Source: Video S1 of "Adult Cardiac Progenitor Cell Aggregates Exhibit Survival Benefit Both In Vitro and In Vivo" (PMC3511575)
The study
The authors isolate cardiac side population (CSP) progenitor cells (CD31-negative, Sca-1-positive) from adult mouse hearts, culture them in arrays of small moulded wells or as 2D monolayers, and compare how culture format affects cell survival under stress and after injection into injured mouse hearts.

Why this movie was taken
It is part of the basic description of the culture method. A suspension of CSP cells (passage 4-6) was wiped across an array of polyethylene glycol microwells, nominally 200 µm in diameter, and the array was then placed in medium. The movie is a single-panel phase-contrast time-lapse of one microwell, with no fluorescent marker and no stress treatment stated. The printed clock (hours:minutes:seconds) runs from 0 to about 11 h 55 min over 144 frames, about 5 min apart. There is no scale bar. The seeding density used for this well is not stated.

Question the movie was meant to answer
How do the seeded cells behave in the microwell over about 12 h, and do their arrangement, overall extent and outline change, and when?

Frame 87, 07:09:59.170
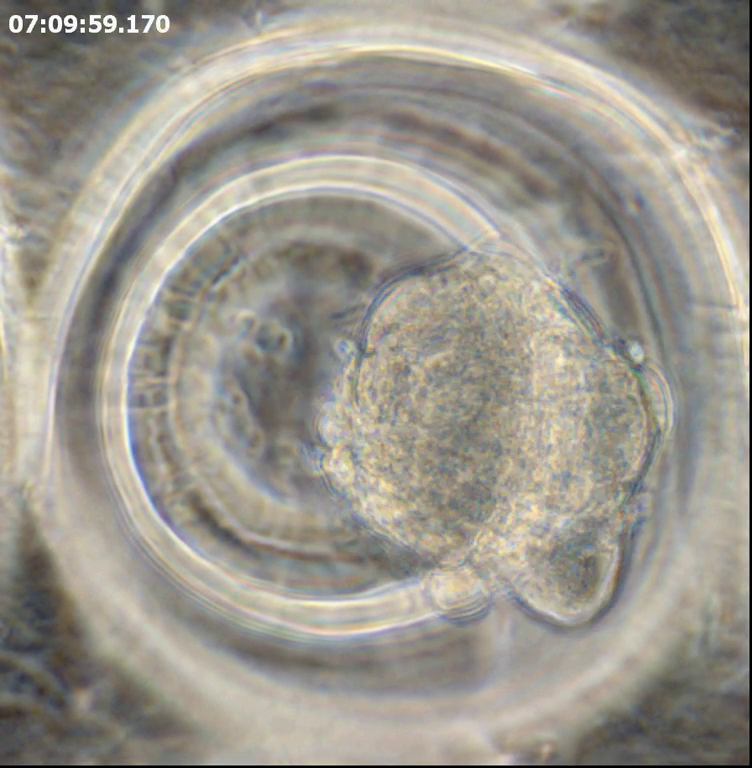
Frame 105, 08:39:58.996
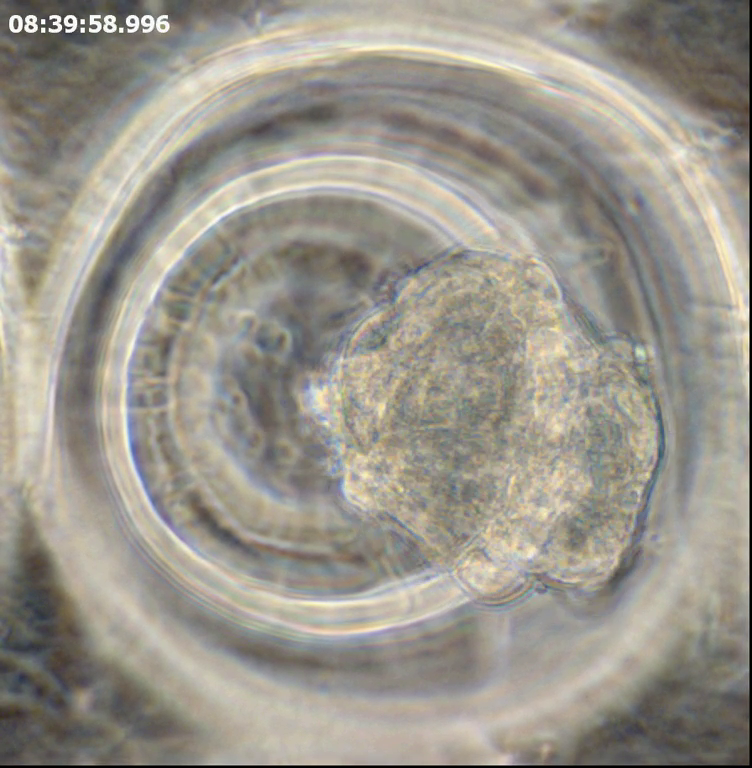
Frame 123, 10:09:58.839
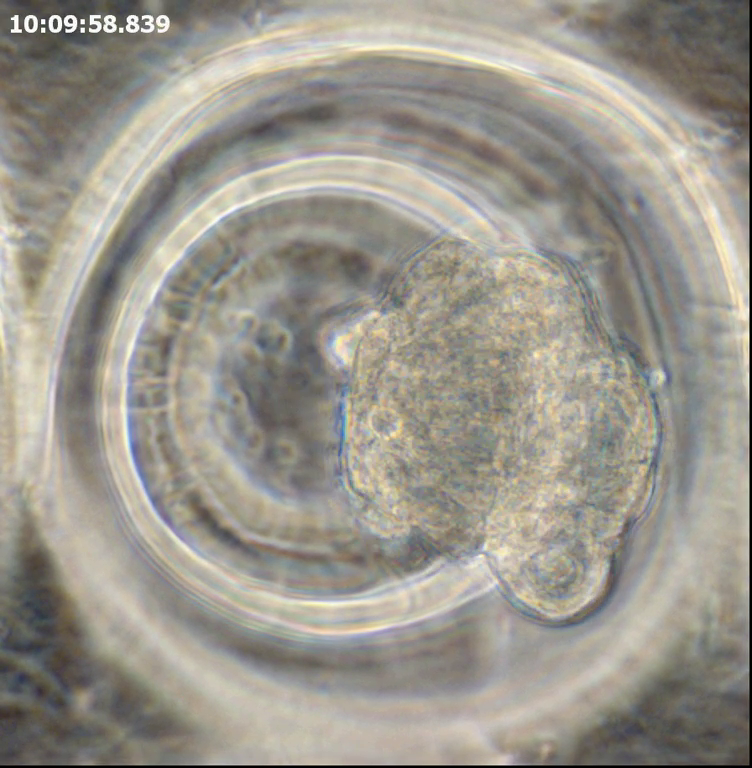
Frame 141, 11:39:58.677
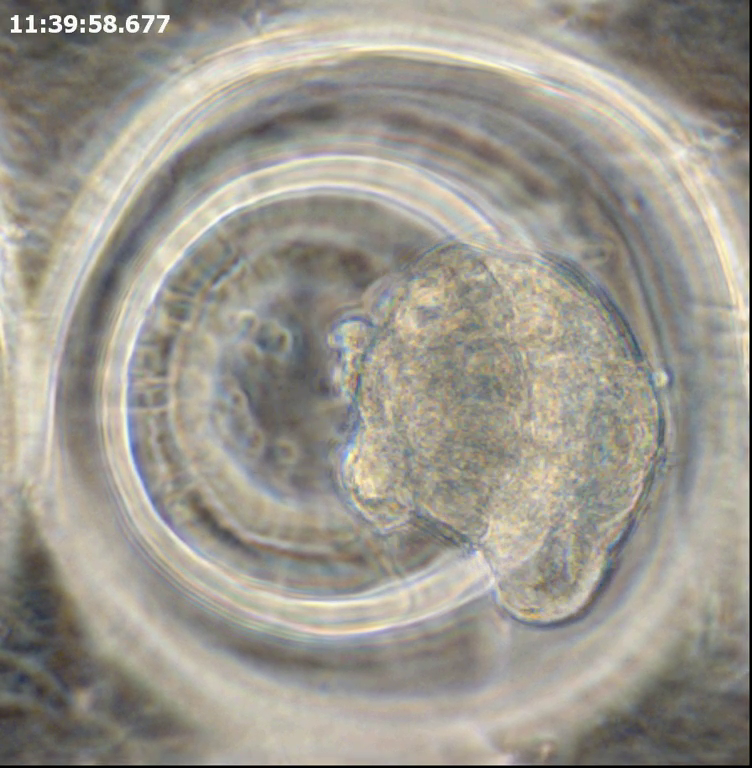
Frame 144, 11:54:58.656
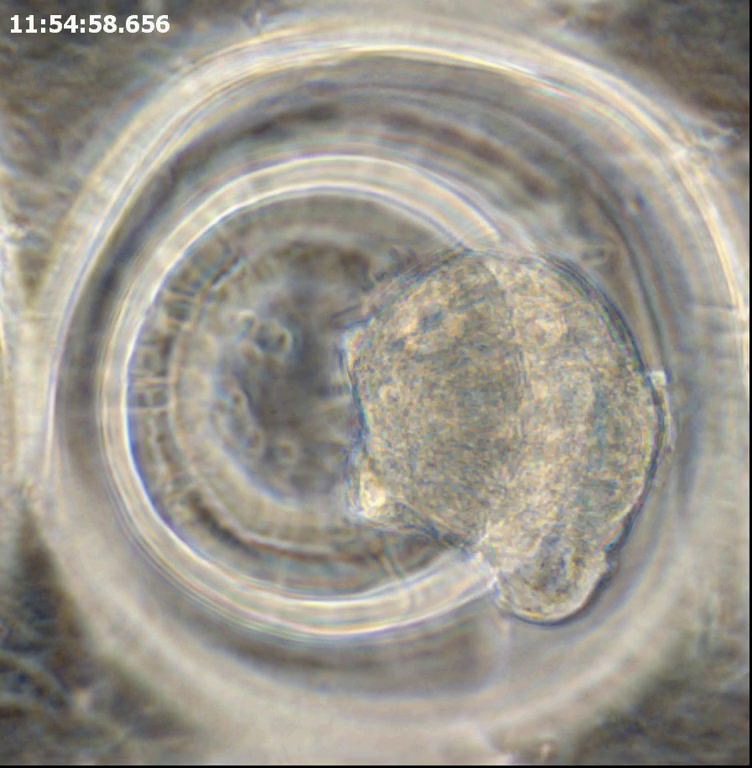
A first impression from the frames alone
Surface and near-surface landmarks drift in the same circular sense, suggesting a slow turn of the whole aggregate. Seen: from about 8:40 the wall-side bright knob climbs along the margin toward the upper end. The upper bulge moves toward the free side. A small bright body on the free margin creeps toward the lower end. The lower lobe's tip shifts back toward the wall side. From about 10:30 to 11:30 a clump under the former knob also moves up and inward. All are clockwise as viewed, though the wall side moves further than the free side. The notes treated these as separate local events. Known: some cell groups rotate collectively once cohesive. Inference: this could be partial rotation or a circulating surface flow, which would also explain why outline features appear and vanish while extent stays constant. Against rigid rotation, the second lower lobe moved the opposite way between 7:10 and 8:40.

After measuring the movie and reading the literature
One heart-cell clump turns, then reverses
In the one filmed clump of mouse heart progenitor cells, the packed clump slowly turned roughly 15 degrees one way and, near 8 hours, switched and turned roughly 20 degrees back.

This rests on one clump in one well with one reversal. Whether it repeats, and whether the cells drive it, cannot be tested here.

Cardiac progenitor cells in this gel well gather into a clump within about three hours; the paper then describes steady size and a smoothing surface. The first reader saw surface features drifting the same way late in the movie and suspected a slow turn. The pixels support that, and the movement reaches the interior.

The well is steady to a fraction of a pixel. Six of six tracked features end clockwise of where they began, though one match is weak and the right-hand debris stops. The internal texture moves with them: in frames 105-140, 69 of 84 windows turn clockwise and 12 oppose; with non-overlapping windows it is 17 of 20. All four halves agree, and turning exceeds shear and size change. Artificial rotation was recovered, and unrotated texture and empty floor gave almost none.

Between frames 66 and 92 the clump turned the other way, in 73 of 84 windows (18 of 20 non-overlapping). The rate passes smoothly through zero near 8 hours. The summed turn is 14-18 degrees counter-clockwise, then 18-22 clockwise, so it rocks rather than spins. The lobe that seemed to contradict rotation moved mostly in the earlier phase and its end.

Several results limit this. Shuffling frame order gives fitted rates as large as the real ones; only coherence separates them, in window counts and fit quality, and narrowly for fit quality in the earlier phase. Rates halve with a different removal of fixed optics, and agreement falls to 55% at the shortest lag in the later phase. The right side is nearly still late on, so this is not rigid rotation. During the earlier phase the clump was still shrinking, about 12% in area, so passive rounding could explain that part. In the later phase area fell about 3%, solidity did not rise and a lobe extended again, which makes passive rounding less likely. Swinging about a wall contact remains open.

The paper does not report this. Its stills jump from 4 to 12 hours and its plot shows diameter only; figures 1, 3, 4 and S1 show no time course of a clump. The nearest paper opened describes oscillatory rotation in fibroblast-microgel aggregates; reversal is modelled in confined sheets. What remains new is one timed turn-and-reversal in a matrix-free cardiac progenitor clump: a new case of a known kind. Many wells, labelled nuclei and a myosin inhibitor would decide it.

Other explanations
1. Passive compaction/rounding torque. For: in frames 66-96 area falls about 12% and a lower lobe is drawn in during the counter-clockwise phase, so it is not excluded there (0.4). Against in 105-140: area nearly flat, no gain in solidity, a lower lobe extends out at 113-127; 0.15 there. 
2. Swinging about a wall contact driven by local contraction. For: right side nearly still late, and two turns of similar size nearly cancel. Against: in 66-92 the right side moved up 7-11 px/h while the left moved down. 0.35; may be the form an active turn takes. 
3. Surface debris or surface circulation only. Against: internal rings and texture share the sense, though phase contrast cannot assign depth. 0.1. 
4. Stage drift, focus, medium flow or tilt. Floor static, frames registered, course smooth over hours; outside flow on a loosely held clump is not fully excluded. 0.05-0.1. 
5. Out-of-plane rolling. Cannot by itself give opposite motions on opposite sides; may add translation. 0.1. 
6. Estimator noise: excluded for sign and coherence, not for exact rate.

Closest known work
Nearest opened: PMC13248798. Fibroblast-microgel aggregates show translational plus rotational motion during assembly, and cells not touching the substrate can 'induce localized oscillatory rotation'. Same: turning of a self-assembling aggregate. Differs: microgels and a substrate the cells crawl on. 
PMC4686989 (opened): model of confined 2D cell sheets with coherent rotation, and reversal in about 60% of runs after synchronous division; cites rotating mammary acini (PMC3277511, PMC3538193; both tried, not in the open collection). 
PMC6023212, PMC10419262, PMC4572703 (human cardiac progenitor spheroids): opened by keyword, no passage on spontaneous rotation. 
Left as new: one timed turn-and-reversal in a matrix-free cardiac progenitor aggregate in a gel well. Searches found none, but they were weak and missed known rotation papers, so absence is not established.

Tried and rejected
Single-sector polar correlations over short windows were too noisy. Lag-3 polar rates of 12-16 deg/h were not used, because local static removal suppresses zero shift and inflates small ones. Fitted omega alone was rejected as a significance test after 60 frame-shuffles. Frames 25-45 not claimed. Rigid rotation and pure surface drift rejected as full descriptions. Ring tracks forward and back do not join into one identity, so no full-length internal track is claimed. The earlier statement that extent hardly changes throughout was withdrawn for the first phase. The outline mask is loose, so only its trend is used.

